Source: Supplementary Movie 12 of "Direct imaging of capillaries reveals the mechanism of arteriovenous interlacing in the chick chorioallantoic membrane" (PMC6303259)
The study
The authors film the chorioallantoic membrane (CAM), a thin vascular membrane outside the embryo, in live chicken embryos grown without shell in plastic cups, and study how its arteries and veins become arranged. Most analyses use days 8 to 13.

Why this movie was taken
It illustrates the imaging method. No dye, fluorescence or staining is used: red blood cells absorb light and act as tracers. Many video frames are registered and combined into one image of the vessel lumens. The movie is a single-panel zoom from 1X to 6X; its final part overlays the actual red cell flow on the lumens. Green is the sum over time of the maximal values given by circulating red cells (a computed map, not a fluorescent marker). The red/orange signal in the last frame is presumably the moving red cells; the colour is not stated. The zoom is a change of magnification, not growth. Embryo age, frame interval and scale are not given. No treatment is mentioned.

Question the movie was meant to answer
What does the CAM vessel network look like from low to high magnification, and how do the circulating red cells relate to the computed lumen map?

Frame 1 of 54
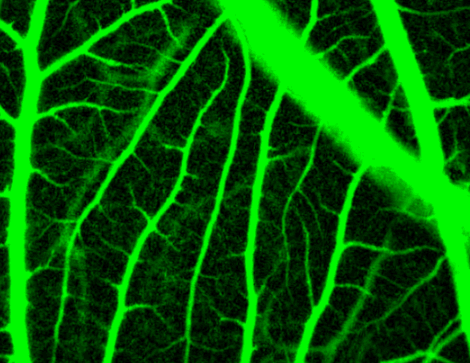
The chorioallantoic membrane is the chick embryo's breathing organ. Allantoic arteries bring oxygen-poor blood from the embryo, a dense capillary sheet beneath the outer epithelium takes up oxygen and releases carbon dioxide, and veins carry the blood back. For every patch of capillaries to be fed and drained, arterial and venous branches must interlace. The study asks how that arrangement arises; this movie zooms from large vessels toward capillaries, then relates red cell flow to the lumens those cells trace. A lumen appears only where red cells passed during recording, so the map shows perfusion rather than vessel walls.

Here the membrane already has a well-perfused, hierarchical network. Broad trunks give way to long, roughly parallel branches bearing short side twigs that fade into a faint mesh, probably the capillary bed, barely resolved at this magnification. Some branches narrow away from the wide oblique trunk, while at least one neighbour narrows toward it and ends just short. Such opposed tapering suggests alternating arteries and veins, though without flow direction I cannot say which is which. Where other branches meet the trunk, they may join it or simply cross it. The blurred bands are probably vessels lying at another depth.

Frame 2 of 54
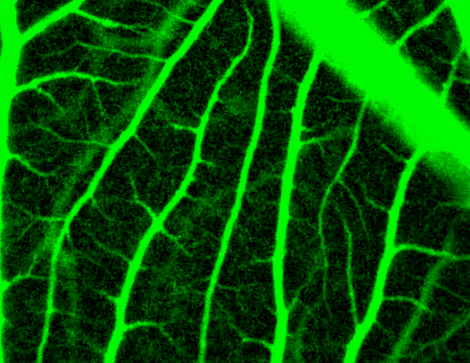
The vessel network itself has not changed. Every branch and twig keeps its connections while all the spacings enlarge together, so the wider look of the vessels is magnification, not growth or dilation.

The closer view shows that the interlacing suspected among the long branches may repeat one level down. Between the two thick branches nearest the wide trunk, one slender vessel leaves the trunk region and thins as it runs away from it. A second rises from the neighbouring thick branch and thins in the opposite direction. The two run side by side past each other's tips with no visible join. That is what I would expect of a small artery and a small vein, whose blood must cross the capillary bed between them, but without flow direction this remains a guess. The tissue between them still shows only faint speckle, so the capillary link is not yet resolved.

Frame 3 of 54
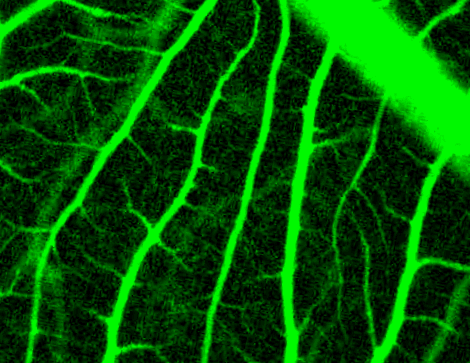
The circulation shows no change over this interval: every junction keeps its place as the magnification rises, so nothing has sprouted or regressed.

The pair of slender vessels beside the wide trunk turns out to be more tightly interlaced than I described. The one coming from the trunk region forks, and the tip of the opposing vessel, rising from the thick branch, lies between the two daughters without visibly joining either. Farther out, a short twig from that same thick branch approaches the outer daughter. The fine vessels therefore seem to alternate by parent across this patch. If one parent is an artery and the other a vein, this would keep each capillary path short and spread exchange evenly. Perhaps flow through the intervening capillaries guides where such tips settle, but a static map cannot test that. Faint speckle between them still does not resolve as capillaries.

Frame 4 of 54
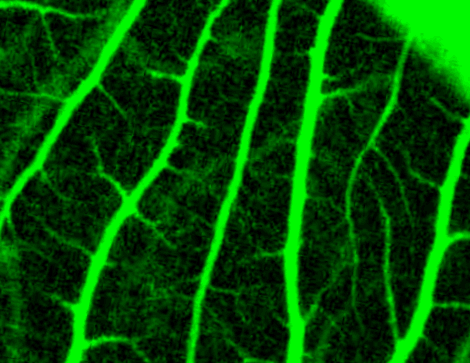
The perfused network again holds its layout while magnification rises, so there is no sign of remodelling. What becomes clearer is how abruptly blood leaves the large vessels. Thick branches give off twigs a fraction of their width, with few intermediate generations. One such twig, on the thick branch to the other side of the forked slender vessel, loses its outline and spreads into a faint brush that reaches toward that vessel. Red cells are probably dispersing into, or gathering from, many capillaries there, each carrying too few cells to be traced sharply. Defocus as the twig changes depth could look similar.

My artery–vein reading of the slender pair needs a caution: the thick branch that supplies the opposing vessel also appears to meet the wide trunk. If both truly join the trunk, they are the same vessel type; alternation requires one merely to cross it. The coming flow overlay could help settle this.

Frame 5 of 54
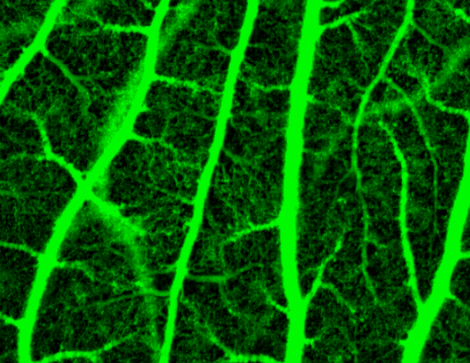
The capillary bed that links arterial and venous branches is now starting to resolve. What was faint speckle between the thick branches becomes a fine mesh around tiny avascular islands. Twigs that seemed to stop short can be followed farther: between neighbouring thick branches, one twig frays into this mesh while short twigs from the opposite branch reach in to meet it. That fits feeding and draining vessels separated by only a short capillary stretch, though direction is still unknown. The old branch points persist, so the longer twigs most likely reflect finer sampling of red cell tracks, not sprouting. The twig I described as fraying into a brush now shows clearer, forked branches, so that brush was at least partly limited resolution.

The broad blurred vessel has shifted relative to the sharp network and now underlies a different thick branch. This suggests a separate recording, with the vessel in another layer that can slide independently, perhaps the yolk sac.

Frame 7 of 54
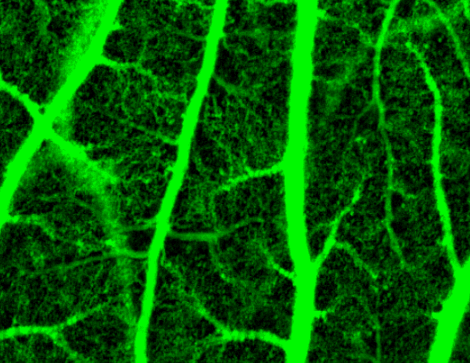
The perfused network keeps every connection while magnification rises, but the closer view suggests two kinds of side twig. The outer two of three neighbouring thick branches give off bright, knobbly twigs that taper toward the middle one, as does the slender vessel rising from the thick branch beyond them. The middle branch and the forked slender vessel instead give off smoother, fainter twigs. These two kinds alternate across the tissue, strengthening the case for arteries interlaced with veins. In another movie of this study, where the vessels are labelled, the bright, beaded twigs are arteries and the veins are dimmer and gather drawn-together capillaries. By that likeness the knobbly twigs are probably arterioles, their knobs perhaps capillaries opening along their length, and the smooth ones venules lying deeper. Calibre or focus could also produce this difference, and flow direction is needed to decide.

A tiny gap with no red cell passage persists where a knobbly twig meets its thick branch. It could be a tissue pillar, like those that split vessels in intussusceptive growth described in other CAM work, or simply the space inside a small vascular loop. It shows no sign of splitting the vessel here.

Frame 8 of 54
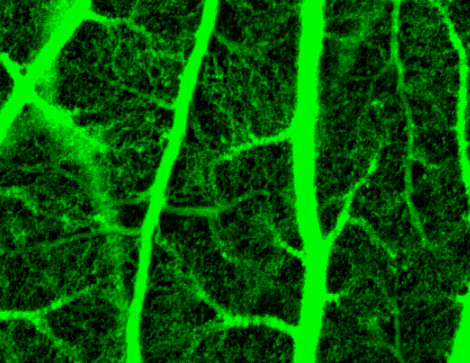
The perfused network shows no sign of remodelling: every junction persists as magnification rises, and the tiny gap at the knobbly twig's root enlarges only with its surroundings, so nothing suggests that this vessel is splitting.

The closer view shows how near opposite supply and drainage may come. A smooth twig from the middle thick branch forks in the tissue, and one faint daughter turns toward the frayed tip of a knobbly twig from the neighbouring thick branch, almost appearing to meet it. If these are arteriole and venule, a true join would be a shunt bypassing the exchange surface. More likely the smooth vessel passes at a slightly different depth and only overlaps the knobbly tip in projection.

On the middle branch's other side, parts of the fine mesh look drawn into strands running between it and its neighbour, rather than an even honeycomb. These may be preferred capillary paths along the pressure drop, but direction remains untested.

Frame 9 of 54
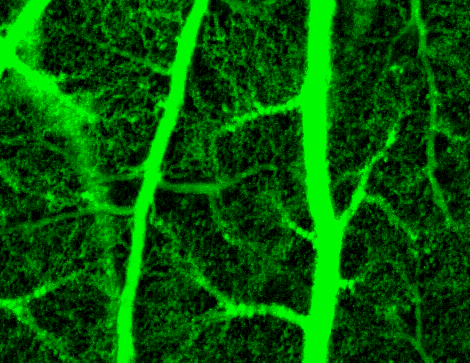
The perfused network keeps its layout as magnification rises, but the capillary bed now looks unevenly distributed around its parent vessels. Gaps with little red cell passage flank the middle thick branch and the base of its smooth twig, whereas along much of the neighbouring branch that bears knobbly twigs the mesh comes closer to the wall. In retina, capillary-free zones mark arteries and are attributed to their oxygen-rich blood. In the CAM it is the veins that carry oxygen-rich blood, so if the middle branch is a vein, as its smooth twigs suggest, a similar explanation is possible. Another is that in other CAM work capillaries thin out beside preferred paths that are merging into a venule (PMC8669669). Depth could also hide capillaries here, and the map tests none of these.

The faint link between the smooth twig's fork and the knobbly tip now looks nearly continuous, so depth overlap is less certain than I suggested. It is grainier and dimmer than either twig, more like a favoured capillary path than a wide shunt. Flow direction must decide.

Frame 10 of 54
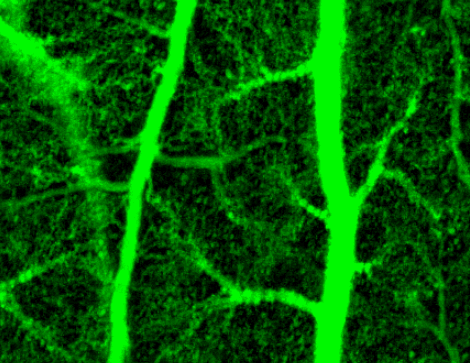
The perfused network keeps its layout as magnification rises, and the closer view brings out how supply and drainage could share one patch of tissue. The smooth twig from the middle thick branch divides three ways: one daughter toward the upper knobbly twig, one outward between that twig and the small middle one, and one curving between the middle and lower ones before fading into mesh. If it is a venule, one vessel could drain capillaries fed by three knobbly arterioles, each capillary path staying short. The lower twig's frayed end reaches almost to the middle branch's wall, so the sparse zone there is not uniform.

The knobs look almost regularly spaced, most clearly on the small middle twig. I suggested capillaries opening along the twigs, but few knobs continue into a visible capillary. Red cells caught at successive positions as they stream through could also bead the map, so the knobs alone are weak evidence for the type of vessel.

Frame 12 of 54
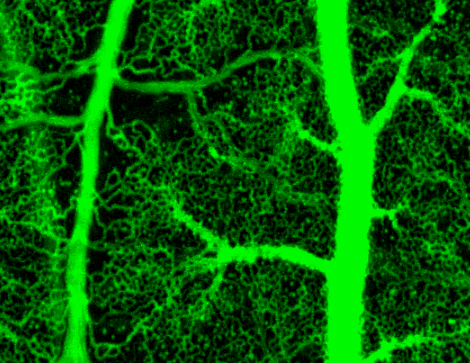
The capillary bed now resolves into single capillaries joined in closed loops, the exchange surface linking the two vessel systems. It appears abruptly around unchanged junctions, so finer recording rather than sprouting explains it.

Capillaries are arranged differently around each parent. Beside the middle thick branch they are sparse and tortuous, bordering cell-free gaps, and a few thin ones reach its smooth wall. Around the neighbouring thick branch a tight mesh of tiny islands comes up to a serrated outline, and the knobbly twigs fray into it. This strengthens an artery–vein pairing, with the neighbouring branch, if it is the artery, perhaps feeding capillaries along its length, though capillaries lying over a vessel could look similar, and direction is still untested.

The suspected shunt, which I had counted as one of the smooth twig's daughters, no longer stands out from the mesh. Instead, the outward daughter now reaches the neighbouring branch's wall; it probably passes beneath, but a join is not excluded.

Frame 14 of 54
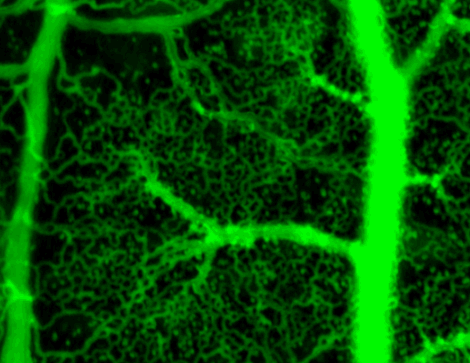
The vessel layout holds, but a new, cleaner set of red cell tracks shows where the smooth twig's inner daughter delivers or collects its blood. I had it fading into mesh; it now continues between the small and lower knobbly twigs, then fans into fine branches close to the neighbouring branch's wall. This suggests one vessel system reaching deep between branches of the other, although the last faint strands may pass beneath that wall rather than join it.

Toward the middle branch, a winding capillary strand can be followed from beside its wall almost to the lower knobbly twig's frayed end. That is the best candidate yet for a capillary route between the two systems, if both ends truly connect.

Beside the fan, a patch that held mesh now shows only isolated spots. Red cells may have bypassed those capillaries during this recording, but altered focus could explain the gap, so I would not call it regression.

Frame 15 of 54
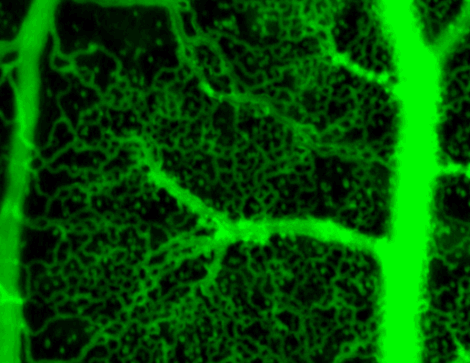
The perfused network is unchanged, since every loop and even the isolated spots in the sparse patches keep their positions as magnification rises. What becomes clearer is depth. At least two fine strands can be followed across the middle thick branch's own track. One comes in obliquely from the far side and leaves near capillaries that run toward the knobbly twigs, so the capillary sheet probably passes over this branch, as expected of a bed just beneath the outer epithelium. This weakens my reading that thin capillaries reaching its smooth wall join it; some may merely cross.

The end of the smooth twig's inner daughter also needs rewording: its "fan" looks less like separate branches than elongated capillary loops, side-by-side strands with short cross-links. Perhaps flow toward or from the twig favours lengthwise paths there.

The isolated spots could be red cells briefly lodged, or passing vertically between layers, but the map cannot distinguish these.

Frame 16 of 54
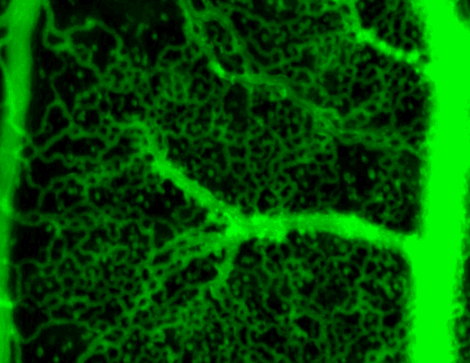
The perfused network holds its layout as magnification rises, with loops and isolated spots keeping their places. The closer view suggests that elongated capillary loops are not peculiar to the smooth twig's end. Where the lower knobbly twig forks, a sheaf of side-by-side strands with short cross-links fans from it into the mesh toward the middle branch. If one twig feeds the bed and the other drains it, red cells probably funnel through few channels near both, favouring lengthwise paths, while the bed between them stays a rounder honeycomb. The elongation therefore cannot tell artery from vein.

I should also qualify the depth argument. Fine strands show across the middle branch's dim track, but the neighbouring branch's signal is saturated and would hide any capillaries crossing it. Whether the smooth twig's last strands join that branch or pass over or beneath it remains open; the flow overlay may help.

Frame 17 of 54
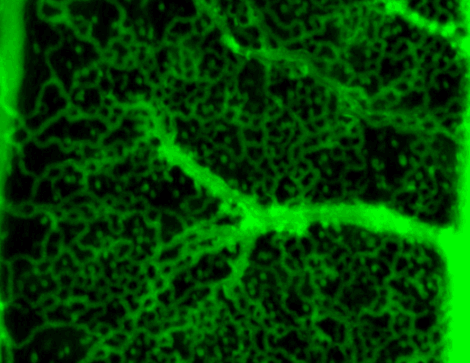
The perfused network shows no remodelling: loops, forks and sparse patches all keep their arrangement and simply enlarge together.

The closer view bears on the isolated spots. Those in the sparse patch beside the smooth twig's end are rounded, roughly as wide as a capillary strand, and have no visible track leading in or out. Similar spots sit within otherwise cell-free islands of the mesh, including around the lower knobbly twig. I suggested lodged red cells or cells passing between layers, but their presence inside capillary loops adds a third possibility: tissue cells in the islands or overlying epithelium whose optical contrast varies slightly and so leaks into the map. If so, the sparse patch may contain even less recorded perfusion than the spots imply.

One strand from the smooth twig's end still reaches the neighbouring branch's border obliquely, but whether it joins remains hidden by that branch's saturated signal.

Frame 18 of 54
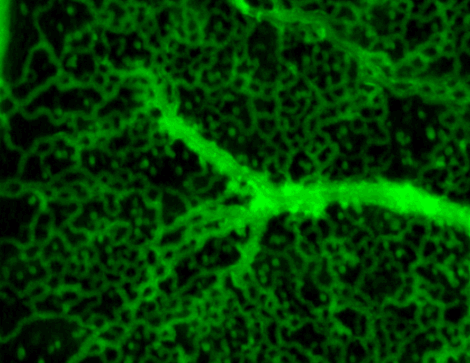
The perfused network again keeps its layout as magnification rises: every loop, fork and isolated spot simply enlarges, with no sign of growth or regression.

The closer view helps with the knobs on the lower twig, whose value as evidence I had doubted. Between its fork and the neighbouring branch, several are short stubs about one capillary wide. Near the fork, thin strands from the mesh reach the twig's edge on both sides, so some knobs are probably mouths of capillaries joining along its length, not just beading from red cells caught at successive positions. A bed connected this way could exchange blood with the twig along its sides as well as at its frayed tip. Other stubs end at a sparse strip beneath the twig; their capillaries may have carried few red cells during recording, or may turn out of focus. Side connections could feed or drain the mesh, so the twig's identity still awaits flow direction.

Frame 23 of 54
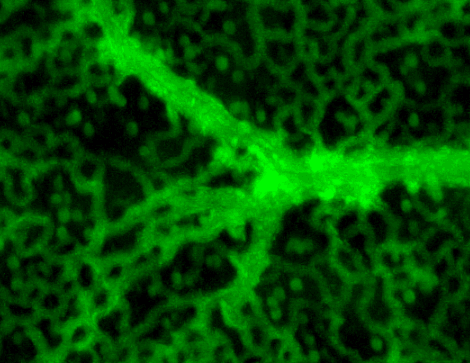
The perfused network keeps its layout as magnification rises, but capillaries now seem connected to the lower knobbly twig more fully at its far end than along its stem. At the fork, side-by-side strands widen and merge into the twig, separated only by slit-like tissue islands that shrink toward it. Back toward the neighbouring branch, several knobs still end bluntly at the sparse strip, with capillary loops resuming beyond it. This study's other movies are described as showing sawtooth side branches of arterioles turning into vertical chimneys, so the stubs may be collaterals that now run steeply out of focus. They could instead be capillaries that have lost contact with the stem, but one map cannot show such a loss.

Opposite those stubs, a strand meets the twig's edge at a bright spot, supporting a capillary mouth; it may turn downward there, stacking red cells along the light path. Faint lengthwise streaks inside the twig probably trace red cell streams, but do not show whether they converge or divide.

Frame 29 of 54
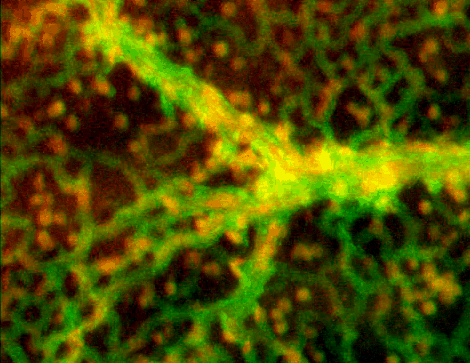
The circulation is now seen in action: with what is presumably the red cell signal overlaid on the unchanged lumen map, the knobbly twig carries blood as uneven clusters of red cells separated by plasma-rich stretches. Just beyond the fork the lumen is nearly free of signal at one moment and densely filled the next, and the side daughter fills, clears and partly refills. The map therefore shows paths used over time, while only part of each lumen holds cells at any instant. The clusters rearrange too completely to follow, so artery or vein remains undecided.

The isolated spots keep their places and brightness while the twig's traffic changes. That argues against my idea of red cells passing between layers and favours fixed tissue cells, or lodged red cells.

Strands below the twig stay almost empty, perhaps because few red cells enter them, though the overlay is also dimmer there.

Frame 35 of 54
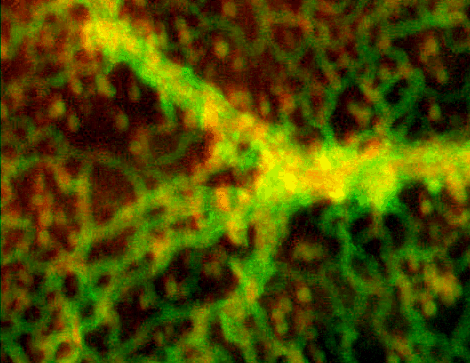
Red cells are now seen entering the exchange bed itself, one or a few at a time, and one can be followed. From frame 29 a single cell leaves the underside of the knobbly twig, rounds a capillary arch and runs on into the mesh by frame 34, moving at most about two cell widths between frames. In the twig's side daughter, a cluster near the twig likewise gives way to one farther out. Blood therefore seems to leave the twig for the bed, as expected of an arteriole. In the forked capillary loop beyond the sparse patch, a packet sits in the side arm, then at its junction, then in the stem, but cells there change too fast to match, so this does not establish flow back toward the twig.

In the twig itself, clusters give way to a smoother, lengthwise stream, then reappear. A small lumen pocket at the fork loses its red cells as a slow file of them creeps out along its far side, so the pocket appears to empty outward.

The isolated spots smear in frame 30, sharpen, and smear again in frame 35, which suggests brief tissue motion or defocus rather than change in those cells.

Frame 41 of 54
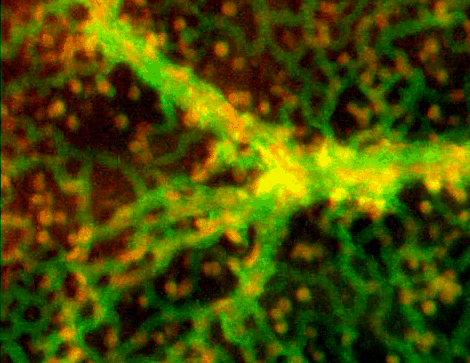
Red cells are travelling through the exchange bed in repeated bursts. In the side daughter, clusters twice appear near the twig and then farther out, leaving the near stretch clear, which strengthens the outward sense and so the arteriole reading. In the forked capillary loop, a packet again appears in the arm, then at the junction, while the arm behind it clears, but successive packets there cannot be matched firmly enough to give a direction.

In the sheaf and the side daughter, separate cells draw out into lengthwise streaks and later look discrete again. The fixed spots stay sharp during the clearest streaking, so the red cells were probably moving faster then. The spots blur in frame 35 and again around frames 39 and 40, a rhythm that may be tissue motion with the heartbeat.

A bright mass at the fork persists as the surrounding traffic changes; it may mark slow flow or a vessel turning vertically. Along the rim of the small pocket, cells creep outward by less than a cell width per frame, so the file beside it is slow traffic. Most spots return to their old places, but one cell in a thin strand beside the twig's larger daughter, until now as still as they are, slips away from the daughter around frame 39. Stillness alone therefore does not prove a fixed tissue cell.

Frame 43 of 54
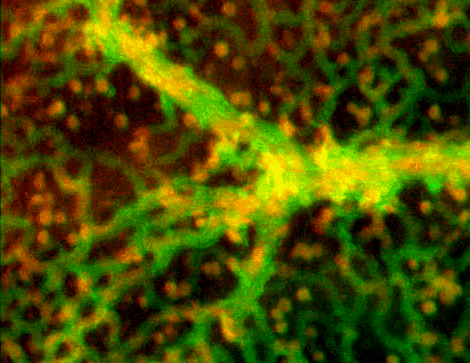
Blood is now leaving the knobbly twig for the capillaries by three routes. On the twig's underside, a slow packet of red cells enters the capillary arch and moves along it by less than a cell width per frame, short enough steps to be matched with confidence. A stretch nearly free of red cells sits at the root of the sheaf, then partway along its lower strands, then farther out, while cells fill in behind it. In the side daughter, a cluster near its own branch point gives way to one beyond it. All three suggest outward flow, so this twig is most likely a feeding arteriole. That agrees with the likeness to labelled arteries elsewhere in the study, although the faster packets in the sheaf and side daughter could still be mismatched between frames.

The thick branch beyond the fork shows cell-rich and nearly empty stretches trading places, but they do not reveal direction. The bright mass at the fork persists but narrows, so it probably includes moving cells and is not simply a stagnant pool. The file beside the pocket still holds cells, but these are slow traffic, since packets along the pocket's rim keep creeping outward. The isolated spots stay put, as lodged red cells or fixed tissue cells would.

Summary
The chorioallantoic membrane exchanges gas through a capillary sheet linking arterial and venous trees. Frame numbers mark time here because no interval is given. In frames 1–4, long, tapering branches interlace, with faint speckle between them. In frames 5–10, a mesh and two kinds of side twig, smooth and knobbly, emerge. By frames 12–18, single capillaries form closed loops. They are sparse along the smooth middle branch and dense around its neighbour, and elongated strands gather at twig ends. The layout shows no growth, sprouting or regression; the changes come from magnification and finer sampling.

From frame 25, the overlay reveals uneven traffic. Red cell clusters alternate with cell-poor stretches in the twig, while capillaries carry cells singly or in small packets. Where cells move slowly enough to follow, they leave the knobbly twig: a single cell through a capillary arch (29–34), a slow packet through the same arch (40–52), and files creeping around a pocket at the fork. Shifts in the side daughter and the sheaf agree. The twig is therefore most likely an arteriole, as its likeness to labelled arteries in another movie of the study suggests. In the wide lumens, cells outrun the frame interval and give no direction.

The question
The movie largely answers it. The network's appearance across scales is clear: hierarchical branches (frame 1), twigs of alternating types reaching between one another (7–10), then a looping capillary mesh that joins at least some twigs (12–23). The relation to flow is also clear in outline. Red cells occupy the mapped lumens, but only part of them at any instant, so the map accumulates successive passages (25–54). The map shows where cells went, not direction, speed or simultaneous filling; the overlay adds direction only in slow capillaries and nearby branches. Spots outside visible channels show that not every signal is a circulating cell. That the smooth middle branch is a vein is inferred from its form, not from flow, and the mechanism of interlacing is not resolved.

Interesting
1. Capillaries are sparse and winding beside the smooth branch, probably a vein, but dense around its knobbly-twigged neighbour, probably an artery (frames 12–16). In other CAM work capillaries thin out beside paths merging into venules (PMC8669669). I am fairly sure of the difference, unsure of its cause. Trace flow from the embryo with high-speed imaging, and use depth-resolved endothelial labelling to separate depth from true absence.

2. The knobbly twig bears blunt stubs along its stem, facing a sparse strip, while strands merge into it at the fork (18, 23). The stubs may be side branches turned into the vertical chimneys described in this study's other movies, or connections that were lost or are forming. Confidence is low. Follow the same twig over days with labelled endothelium in depth, altering flow by local occlusion.

3. Most rounded spots persist while traffic changes (25–54), but a few still cells later slip away, one in a thin strand (39–40) and one isolated spot after frame 43. At least those were probably lodged blood cells; the rest could be fixed tissue cells. I am fairly sure most are stationary, unsure of their identity. Label red cells and nuclei, and compare images with flow briefly stopped.

